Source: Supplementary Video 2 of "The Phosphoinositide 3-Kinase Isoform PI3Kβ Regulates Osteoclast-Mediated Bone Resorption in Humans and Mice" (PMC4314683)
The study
The authors use a PI3Kβ-selective inhibitor and PI3Kβ-/- mice to test what this phosphoinositide 3-kinase isoform does in the development and function of osteoclasts, the multinucleated cells that resorb bone.

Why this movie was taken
It is one of a pair following F-actin live during osteoclast development, in wild-type (Video 1) and PI3Kβ-/- (Video 2) cultures. This file is most likely the PI3Kβ-/- culture; the frames carry no genotype label. Mouse bone marrow-derived myeloid progenitors expressing Lifeact-EGFP were cultured with 50 ng/ml M-CSF and 50 ng/ml RANKL. Green is Lifeact-EGFP, a short peptide that binds fibrillar actin. Single panel, imaged with an IncuCyte Zoom or Nikon BioStation IM-Q (which one is not stated). No clock is printed; the frame interval and total duration are not given. Scale bar 200 µm.

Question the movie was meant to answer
How do the cells and the distribution of their F-actin change over time during culture with M-CSF and RANKL?

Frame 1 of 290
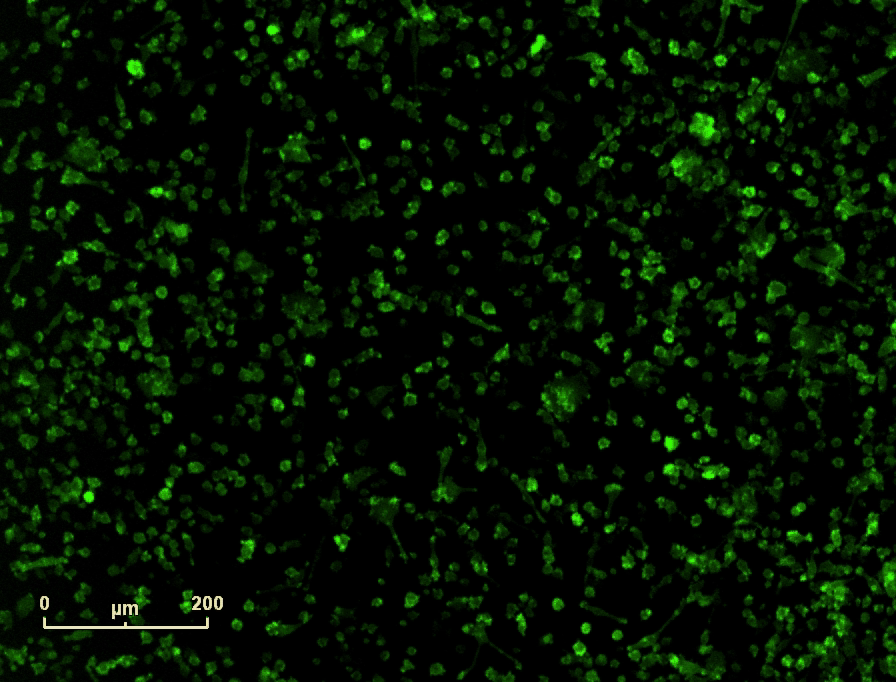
The culture holds myeloid progenitors that M-CSF keeps alive and proliferating while RANKL, acting through RANK and ultimately NFATc1, directs them toward the osteoclast fate. In other osteoclast cultures, committed mononuclear cells migrate together, fuse into multinucleated giants and reorganise F-actin into podosomes, first clusters, then rings, then a stable peripheral belt; on bone the equivalent is the sealing zone that encloses the resorption site. PI3Kβ makes PIP3 at the membrane, a lipid that can influence survival, cytoskeletal remodelling and vesicle traffic, so its probable absence here tests which of these steps depend on it.

At this point the population is still mostly mononuclear-sized precursors. Most cells are compact, roughly 10–15 µm across, and Lifeact outlines many as a thin cortical rim, as expected for rounded or weakly spread cells. A minority are spindle-shaped with long, thin processes, probably migrating or anchored macrophage-like cells. Scattered broader bodies, about 40–60 µm across with mottled actin, may be early polykaryons, well-spread macrophages or tight aggregates; without a nuclear label, the frame cannot separate these. Precursors crowd closely in many places, giving them potential fusion partners, but no cell yet shows a clear peripheral actin belt.

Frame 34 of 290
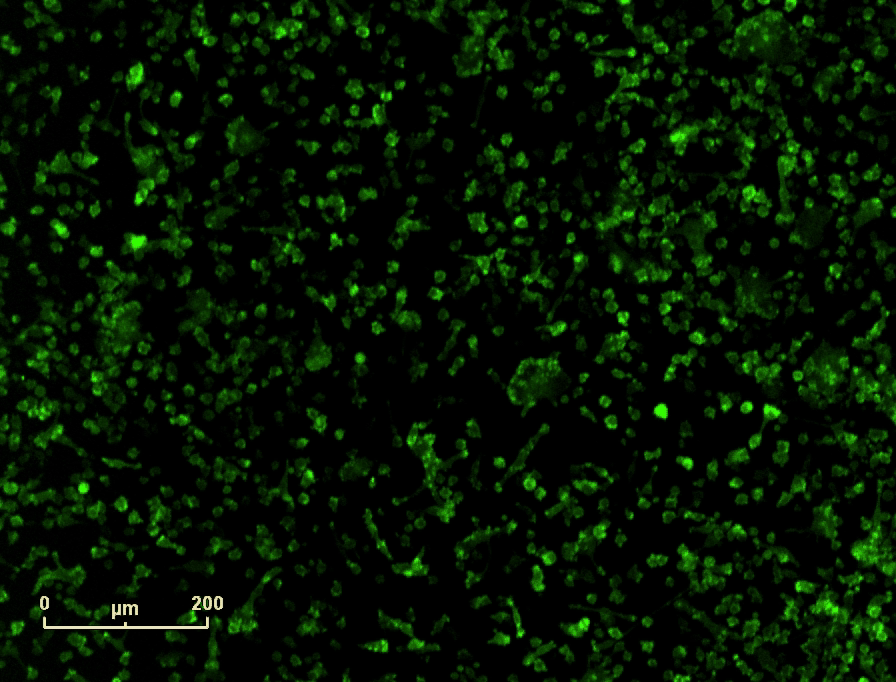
The precursors are still mainly migrating and sorting into contacts, while a few broad cells enlarge, probably by early fusion. Compact cells remain the large majority but have rearranged almost completely, and more of them now lie in short chains and clumps, which gives fusion-competent cells prolonged membrane contact. Contact alone does not commit them: a bright cluster on the right held together at first, then loosened and broke up, so it was at least partly a reversible aggregate.

The broad cell near the centre persists throughout, shifts only slightly, and spreads from about 55 to 70 µm, with Lifeact now clearer along part of its margin. Similar broad, mottled bodies, about 60–80 µm across, lie toward the upper right and right edge. Their bright spots could be podosome clusters or small cells lying on top. No complete ring or belt has formed. If this is the PI3Kβ-/- culture, motility and early enlargement do not strictly require this isoform.

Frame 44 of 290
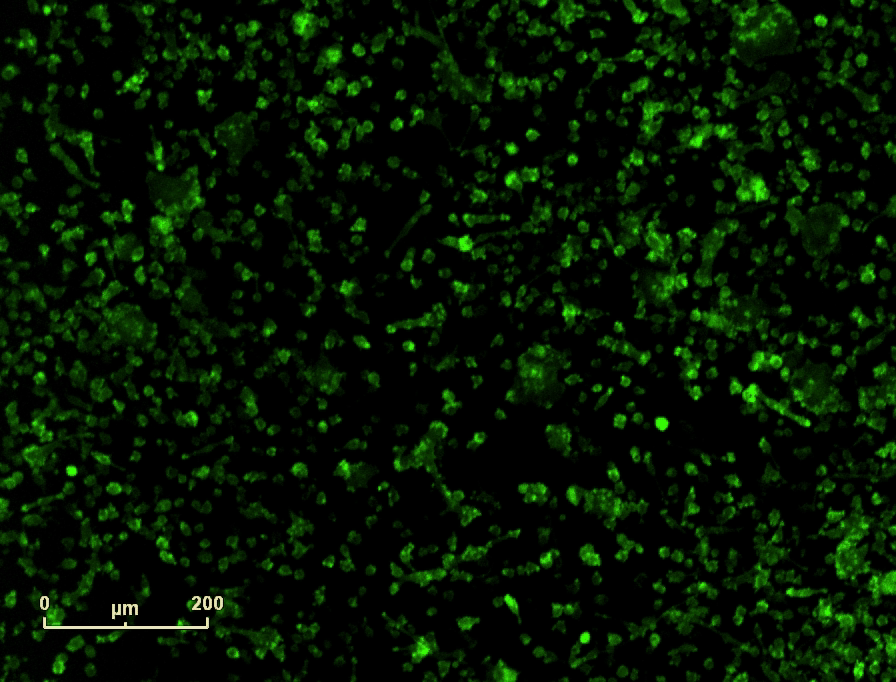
A few broad cells keep consolidating while most precursors go on moving and exchanging neighbours, so the culture is still at or before early fusion. At upper left, a compact, process-bearing cell shifts downward and flattens into a thin, angular body roughly 60 µm across. On the left, a loose mottled patch draws into a rounder body of similar size. Fusion could explain both, but so could spreading or tighter packing, because individual membranes and nuclei are not resolved. Right of centre, broad cells and small precursors crowd together and then partly separate, again showing that contact need not end in fusion.

The central cell changes outline but does not clearly grow. Its Lifeact-rich margin fades as bright patches concentrate inside, so the earlier edge signal was not a stable belt. The patches fit podosome clusters turning over, though overlying small cells remain possible. The large upper-right cell has a smoother, rounder outline, but no continuous peripheral actin ring.

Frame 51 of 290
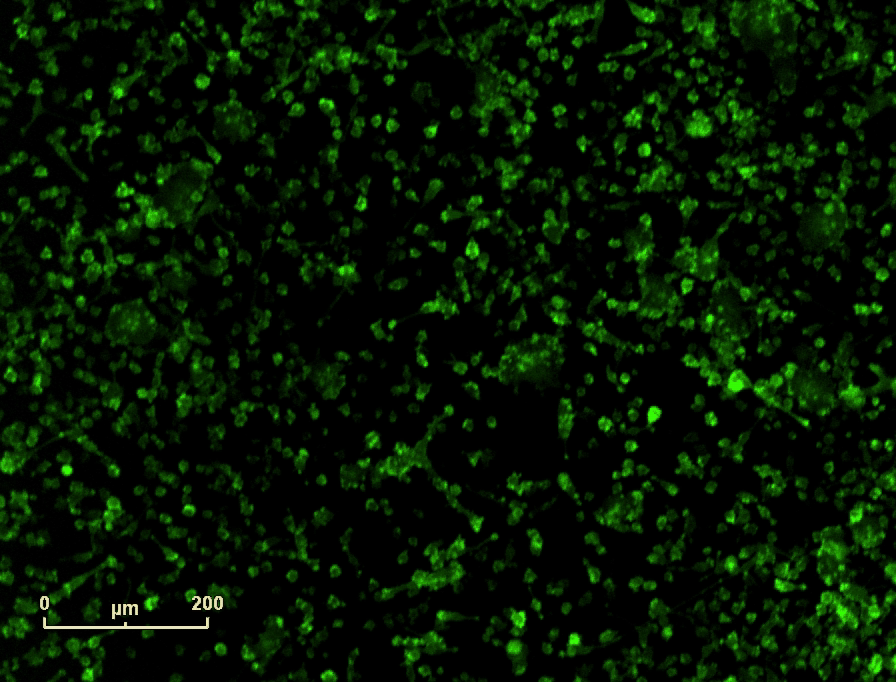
The broad cells are now remodelling their shape and drawing neighbours into contact, but none has organised its actin into a belt. Right of centre, a long, rod-shaped cell creeps toward a group of broad cells: its front widens and advances only about 15 µm while its rear stays anchored and thins into a tail. That polarity suggests directed movement with a fixed rear adhesion, a plausible prelude to fusion. However, its wedge-shaped body still looks separate from the others, so I would call this contact, not fusion.

The central cell stays roundish while its bright actin patch shifts, then elongates sideways to about 85 µm, with Lifeact spots scattered through it and along its edge. Podosome clusters dispersing as the cell spreads could explain this, as could small cells attached to it. The upper-left body loses its angular outline and becomes rounder, with a dim interior and a patchy edge, while the left-hand body remains compact. These large cells therefore persist amid constantly moving precursors, favouring real spread cells over loose aggregates, though their nuclear number remains unknown.

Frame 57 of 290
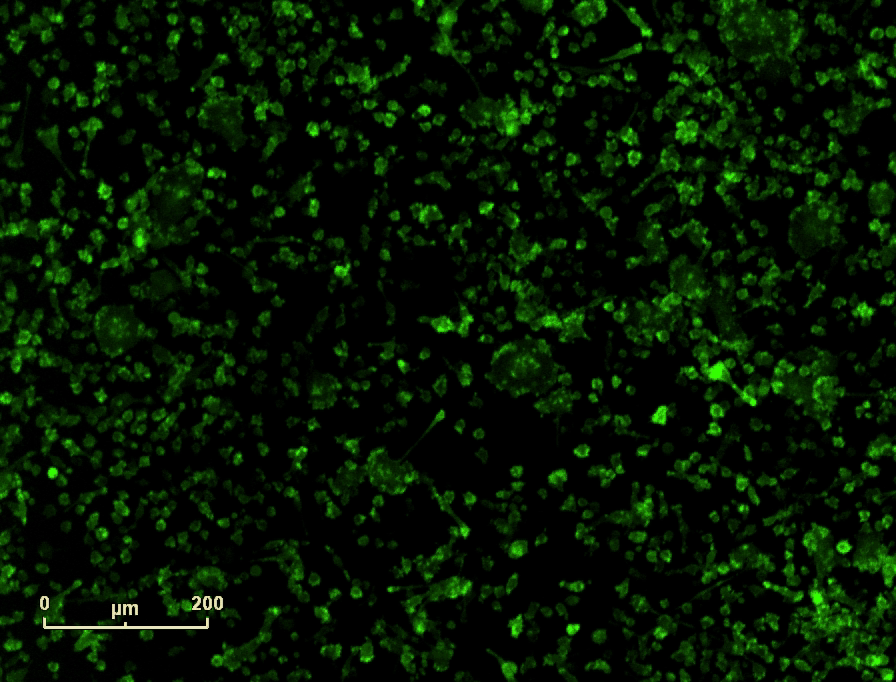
The broad cells are consolidating into rounder, spread bodies while pulling in their processes, and their actin is still in scattered foci rather than a belt. The central cell draws back from its sideways stretch to an oval of about 90 by 75 µm. Its bright patch comes and goes inside, then gives way to many small Lifeact spots, some along a sharper margin. Podosome clusters turning over and dispersing would explain this, though the margin may again be temporary.

Below and left of it, a branched cell gathers into a compact body, leaving one thin process. Right of centre, a tailed cell similarly retracts its process and broadens beside a dim, spread neighbour. Rear detachment and respreading could produce both changes without fusion, and neither cell shows a clear merger.

The bright wedge-shaped migrant keeps its own outline as its tail shortens, supporting the earlier reading of contact rather than fusion. If this is the PI3Kβ-/- culture, spreading and tail retraction still occur without this isoform.

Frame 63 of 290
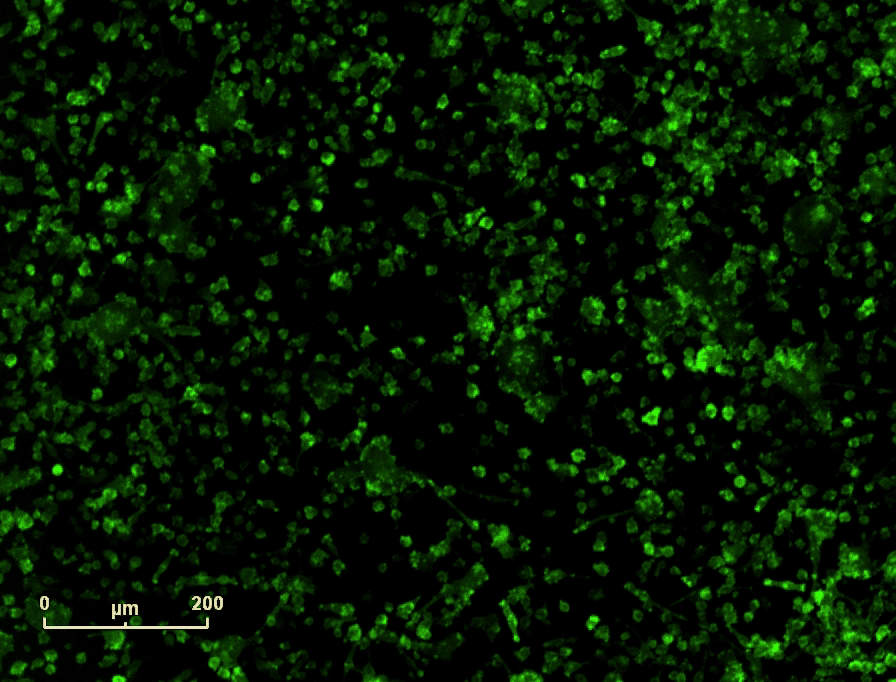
The broad cells are still adjusting their adhesions and shape, with no lasting actin belt. The central cell first keeps its spotted margin, then narrows from about 85 to 55–60 µm across; its foci become sparse and its edge less distinct. That fits podosome turnover with partial retraction, and confirms that the sharper margin was temporary. The large cell toward the upper right instead gathers Lifeact into an internal patch within a dim, rounded body, probably a podosome cluster or a small overlying cell.

Below and left of centre, the branched cell shortens its club-ended process, loses it and briefly rounds up, then becomes angular again, consistent with release of one adhesion and respreading. The bright migrant loses its tail, compacts and later appears as a dimmer, lobed cluster beside the broad cells. It may be rounding up or gathering neighbours; fusion is not demonstrated. Actin remodelling is therefore active, but the transition to a mature osteoclast belt has not occurred.

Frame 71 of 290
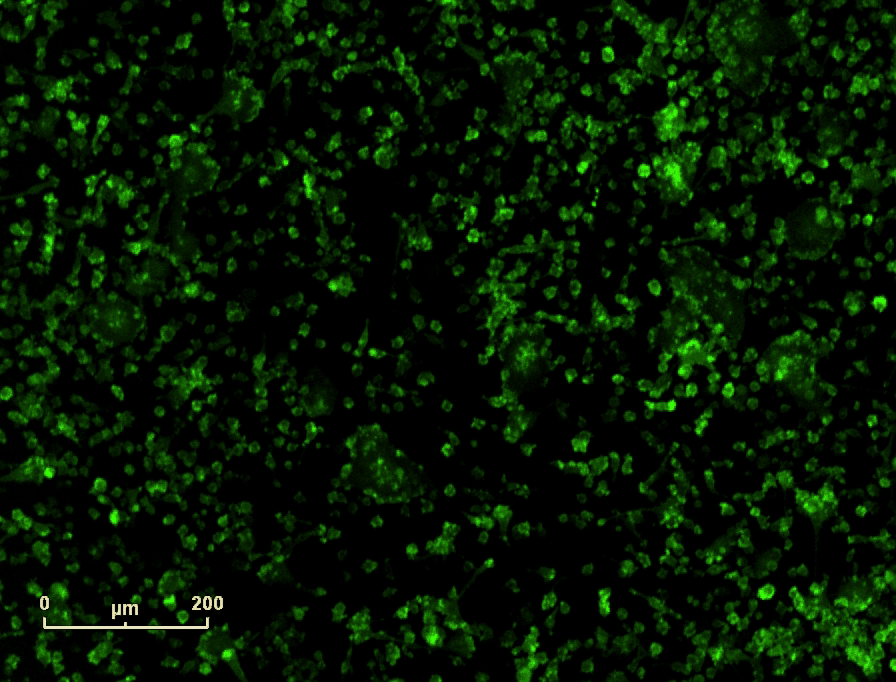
Probable fusion is now producing the first large cells, although none has closed an actin belt. Right of centre, dim bodies partly hidden by precursors come together under what looks like one outline, about 105 by 135 µm, with a smooth convex side and Lifeact foci scattered inside and along its edge. A denser, mottled lower part and a bright cluster beneath it can still be told apart, so this may be close contact rather than a completed merger.

Below and left of the central cell, the branched cell gives the clearer sequence. A small dim neighbour lies against it with a visible border at about frame 62; the border is lost by about frame 66, and by frame 71 one triangular body about 95 µm across, dotted with probable podosomes, occupies both places and has lost its trailing process. Fusion explains this best, though spreading over or under the neighbour is possible.

The broad cell at the upper right edge has a dimmer interior and more foci near its margin, perhaps an early peripheral shift. By contrast, the elongated body at upper left thins in the middle into two dim bodies joined by a broad strand, so it was either two linked cells or one cell being stretched.

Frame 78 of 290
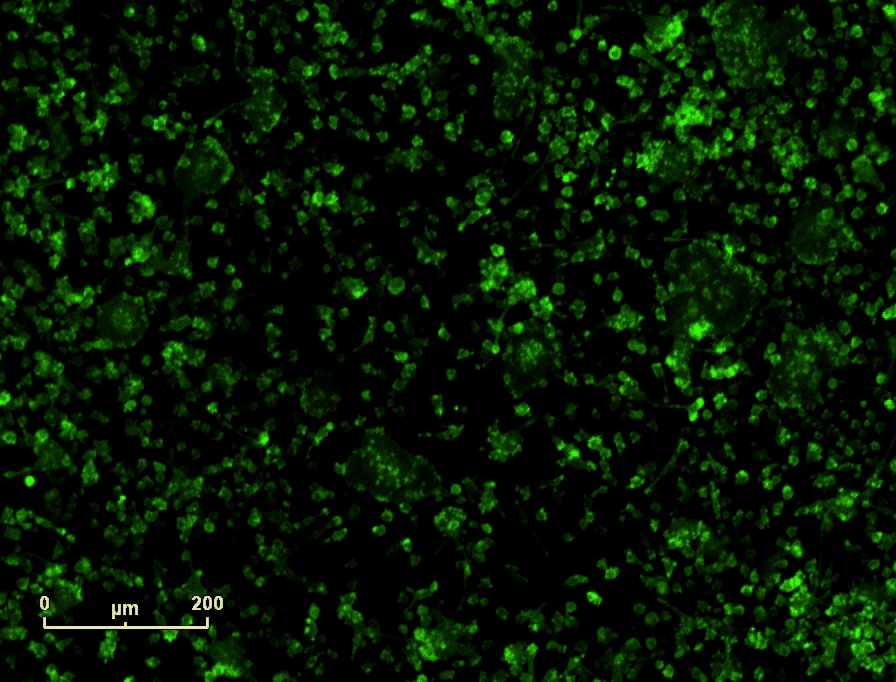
The strongest fusion candidate is consolidating into a rounded giant cell and beginning to place actin at its edge. Right of centre, the dim sheet first curves around a mottled body below it, with a notch between them at about frame 73. The notch then fills, leaving a continuous cell about 115 µm across, while a bright cluster at its lower edge stays distinct. Merger with part of the lower body would explain the filling, but so would spreading beneath it. Fine Lifeact foci now trace much of the upper and outer margin while larger foci remain inside, suggesting that podosomes are beginning to sort peripherally, though there is no closed belt.

Other broad cells differ: the central one gathers foci into a central cluster, and the triangular cell below it broadens to a 115 µm oval, with foci mostly inside. Toward the upper right, a bright aggregate opens into a dim, spread body as small cells shift to its margins.

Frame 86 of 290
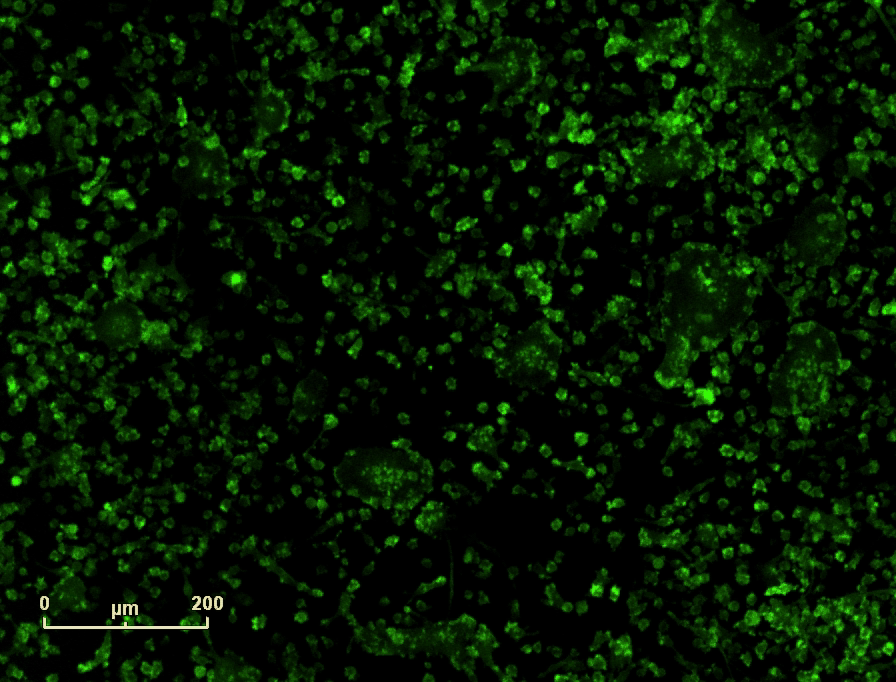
The strongest fusion candidate now appears to be taking in, or extending into, the body below it. The bright cluster at their junction loosens and the cells shift away, so it was probably a group of overlying precursors. Beneath it, a mottled lobe comes into broad contact with the giant cell, then lengthens to about 65 µm with an actin-rich tip. Cytoplasmic continuity through fusion could explain this, but so could a protrusion or a neighbour tucked beneath; no content mixing is resolved. Fine Lifeact foci keep tracing much of the giant's upper and outer margin, so peripheral podosome sorting is more persistent here than in the central cell, whose cluster disperses again.

The cell to its lower right firms into a smooth oval about 85 by 110 µm with some foci at its edge. The oval cell below centre gains a smoother outline but keeps most foci inside. Near the bottom, a mottled clump becomes a body about 170 µm long, perhaps fused or merely aligned cells. No belt has closed.

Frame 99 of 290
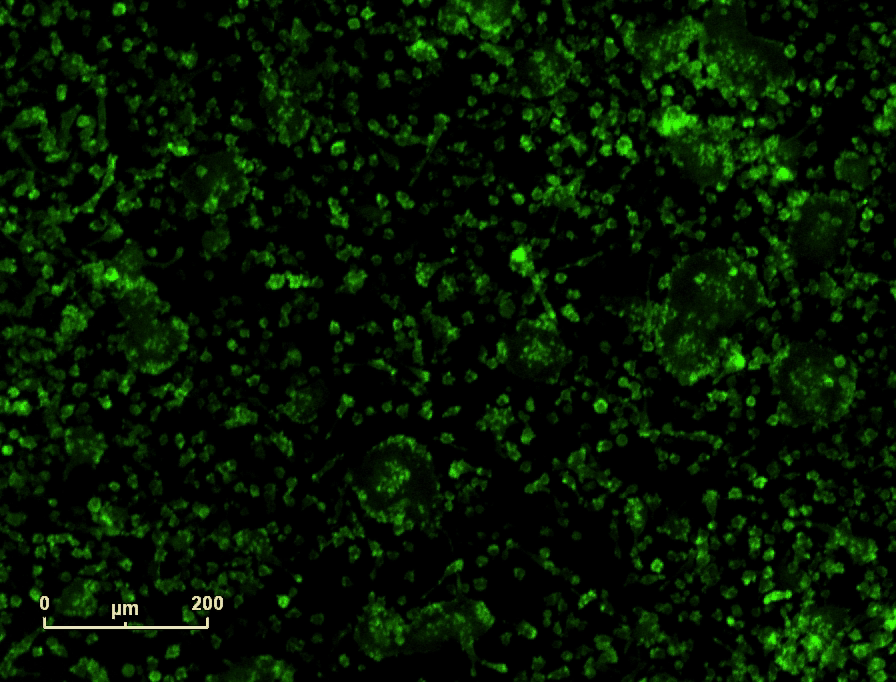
The strongest fusion candidate is incorporating its lower lobe, which makes fusion or true continuity more likely than a neighbour tucked beneath. Right of centre, the lobe broadens from its base until the waist nearly disappears, leaving one body about 115 by 165 µm with no boundary resolved across it. A broadening protrusion of the same cell remains possible. Fine Lifeact foci now follow much of the outer margin and extend around the lobe, as if its podosomes are joining the same peripheral pattern, but gaps remain.

On the left, a second merger is likely. At frame 86 a mottled clump presses against the round body with a clear border; by about frame 92 the border is gone and foci fill the clump's side of one shared outline, which becomes a curved cell about 130 µm long. Spreading beneath the clump is the alternative.

The oval cell below centre rounds up to about 100 µm and sorts its foci into a marginal arc plus a central cluster, probably an intermediate between clusters and a belt. The bottom body shows two lobes with a notch, so aligned cells now seem likelier than a single fused cell. If this is the PI3Kβ-/- culture, peripheral podosome sorting can begin without this isoform.

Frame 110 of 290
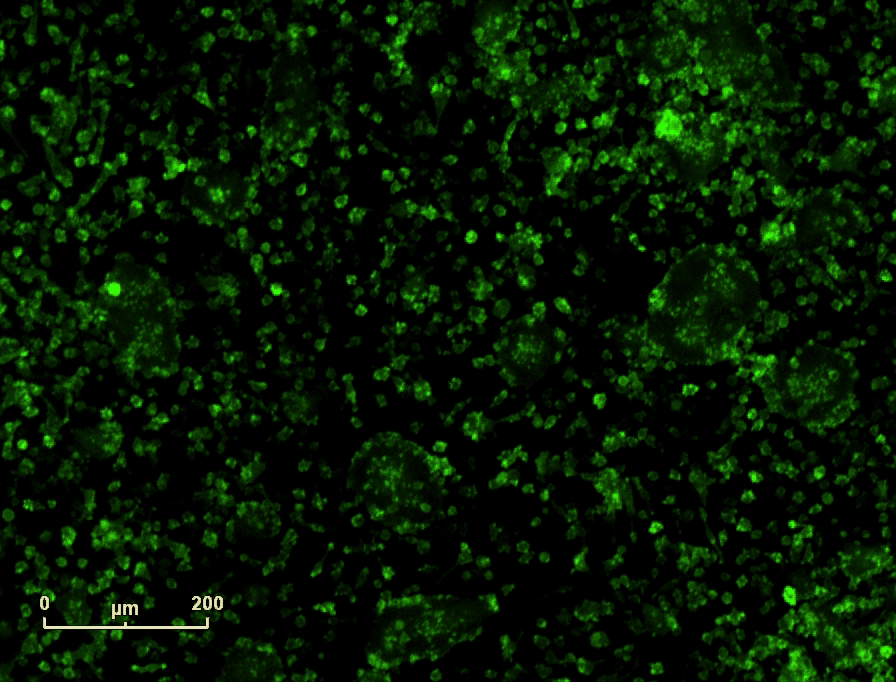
The strongest fusion candidate now behaves as one cell. Its waist disappears by about frame 105, then the lobed body rounds into a disc about 140 by 145 µm. Its area changes much less than its shape, so it is mainly redistributing a shared cytoplasm and its adhesions. Fine Lifeact foci border most of the disc, but many stay scattered inside and gaps persist: peripheral sorting, not yet a belt. Meanwhile a separate mottled cell, about 50 µm across, presses against its lower-left side, and an actin-rich seam runs along the contact until about frame 108. In other osteoclast cultures a zipper-like actin structure appears transiently where fusing cells meet (PMC5550915); this seam could be one, but its fine structure is not resolved.

On the left, the curved cell becomes continuous with a dim body above it by about frames 101–107 and fills out to about 90 by 145 µm, probably another fusion. The bottom body loses its notch and becomes an angular sheet with an actin-rich upper edge. Continuity, by fusion or spreading, is therefore plausible again, and my preference at frame 99 for aligned cells looks weaker. The oval cell below centre keeps its marginal arc while its central cluster loosens. Individual precursors remain abundant, so any fusion is still localised to a few cells.

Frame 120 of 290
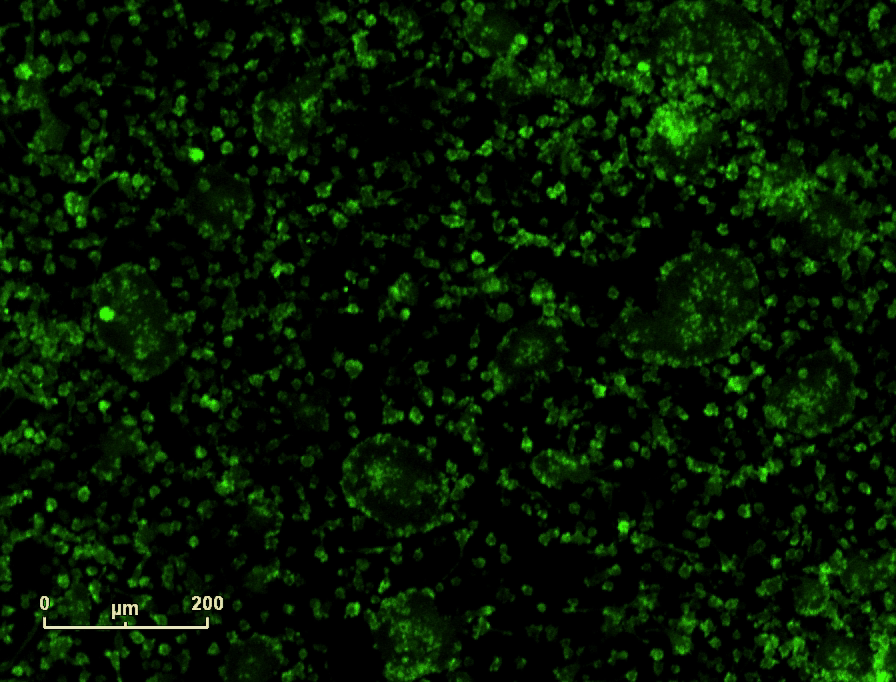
The giant right of centre now appears to take in the mottled neighbour that was pressed against it, while more of the large cells place actin at their edges. The seam between the two is almost gone at frame 110; by about frames 111–113 a dim interior runs through the junction and the neighbour forms a lobe edged with fine foci that join the giant's own margin. The lobe then broadens into a tapered extension, and the whole cell spans about 170 µm. Because the neighbour was a distinct cell beforehand, fusion is likelier than a protrusion, although membranes and nuclei are not resolved. The extension approaches the central cell without clearly joining it.

The oval cell below centre spreads to about 120 by 135 µm and carries its marginal arc around more of its perimeter, while keeping an internal cluster. The left-hand cell also gains a smoother, dotted edge. At upper right, a dim giant about 170 µm wide shows a clearer convex margin. Peripheral sorting is therefore spreading between cells, but many foci remain inside and no belt has closed. The bottom body instead draws in to a compact form, probably by releasing adhesions.

